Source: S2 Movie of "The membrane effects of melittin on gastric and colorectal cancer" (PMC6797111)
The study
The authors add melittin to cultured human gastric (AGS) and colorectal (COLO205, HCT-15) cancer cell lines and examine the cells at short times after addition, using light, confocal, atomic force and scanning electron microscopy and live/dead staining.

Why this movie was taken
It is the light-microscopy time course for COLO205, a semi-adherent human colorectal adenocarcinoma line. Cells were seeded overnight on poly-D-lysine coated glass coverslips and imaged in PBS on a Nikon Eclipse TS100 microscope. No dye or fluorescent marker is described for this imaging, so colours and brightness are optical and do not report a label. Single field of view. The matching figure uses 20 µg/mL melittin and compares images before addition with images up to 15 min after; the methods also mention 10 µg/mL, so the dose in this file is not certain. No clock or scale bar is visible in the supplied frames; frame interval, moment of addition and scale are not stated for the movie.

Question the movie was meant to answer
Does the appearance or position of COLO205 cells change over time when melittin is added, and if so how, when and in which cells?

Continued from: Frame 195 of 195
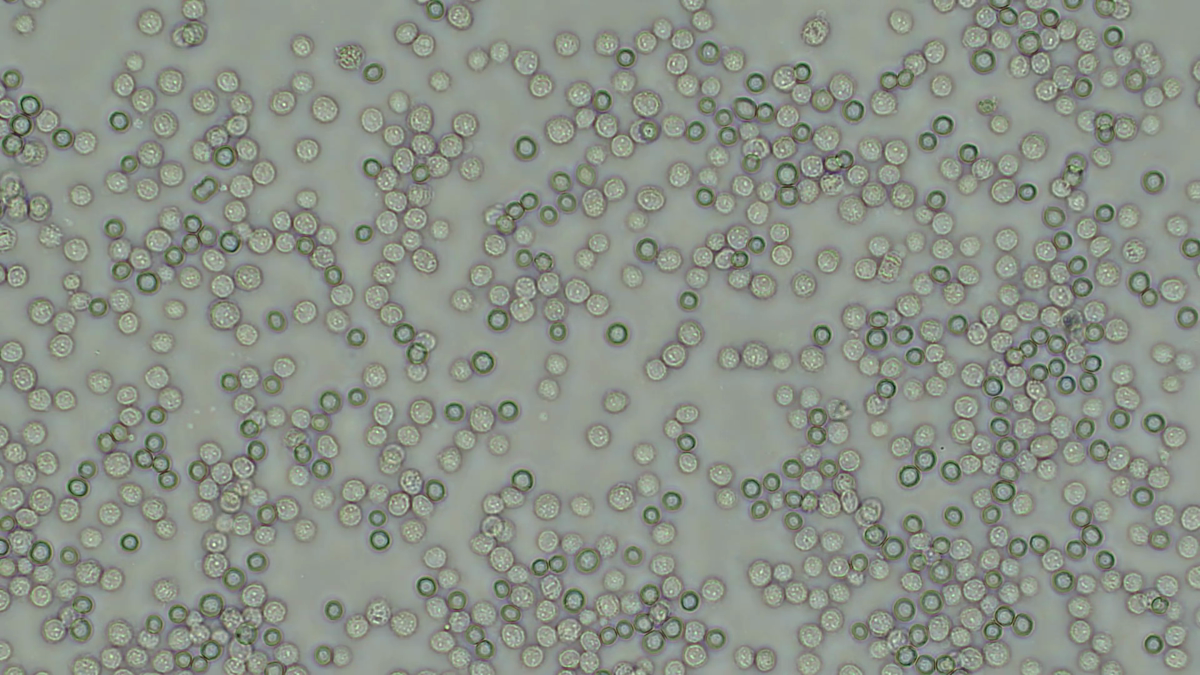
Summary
COLO205 cells keep a dense cytoplasm behind an intact membrane and grip polylysine weakly and unequally. Times are frame numbers, since no interval is given. Most cells were round and refractile in frame 1. Between frames 4 and 7, flow, probably from liquid addition, swept away or rearranged loose cells while anchored ones held. By frame 14, scattered anchored cells had turned pale and granular and often widened, probably because water entered and soluble contents escaped. Onsets were spread out, and fading took from about three frames to several tens, typically about a dozen. Among well-separated cells refractile at frame 14, just under half kept full dark rims at frame 29, about a third at frame 41 and about three in ten at frame 63. After that, conversion fell to a trickle: the lowest cell of the short chain paled at about frames 60 to 70, and a large cell at the upper central cluster only at about frames 95 to 125. A refractile minority of nearly three in ten, including the large single near the centre, lasted to frame 195, though a few of its members were slowly losing rim darkness. Most pale cells stayed attached without visibly fragmenting or recovering. Melittin probably permeabilised them past cell-specific thresholds.

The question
The movie answers this partly. Appearance clearly changes: frames 7, 14 and 41 show anchored cells losing their dark rims, becoming granular and often widening. This spreads singly, without an advancing front, to most cells, whether isolated or touching others; frames 63 to 195 show the near-plateau with rare late failures. Position also changes, mainly in frames 4 to 7 and in loosely held cells, but fluid motion explains that better than a melittin response; in the paper's confocal movie of this line, most cells in view also vanish early. Later, most cells stay put. Attribution to melittin and time after addition remain unclear, because addition is unmarked, dose and interval are unknown, and no untreated field is shown. Pallor suggests leakage but does not prove death.

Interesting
First, a refractile minority persists for more than 100 frames of near-plateau, with only rare and slow late failures (confident). Free peptide may be spent, or these cells may bind less or resist better. Add a second dose with a viability dye, vary cell density, and measure residual peptide activity on fresh cells.

Second, touching cells can fail at very different times, although they presumably share a bath, and the fading itself ranges from a few frames to tens (confident in both, unsure of cause). Membrane composition, pore number or cell-cycle stage could set delay and rate. Survivors often look compact late on, but paling adds width; among about fifty well-isolated cells, survivors and converters had similar widths at frame 14, so starting size is not an obvious cause. Combine single-cell tracking with fluorescent melittin and a cell-cycle reporter.

Third, pale cells widen, then stop, and remain attached as round remnants, although at least one later narrowed (confident in the appearance, moderately in the interpretation). They show no widespread large blebs, whereas the spread AGS cells in the companion movie bleb extensively. Protein loss may end osmotic swelling while residual cortex holds the shell. Test with cytosolic GFP, dextrans of graded size, external osmotic protectants and actin disruption.

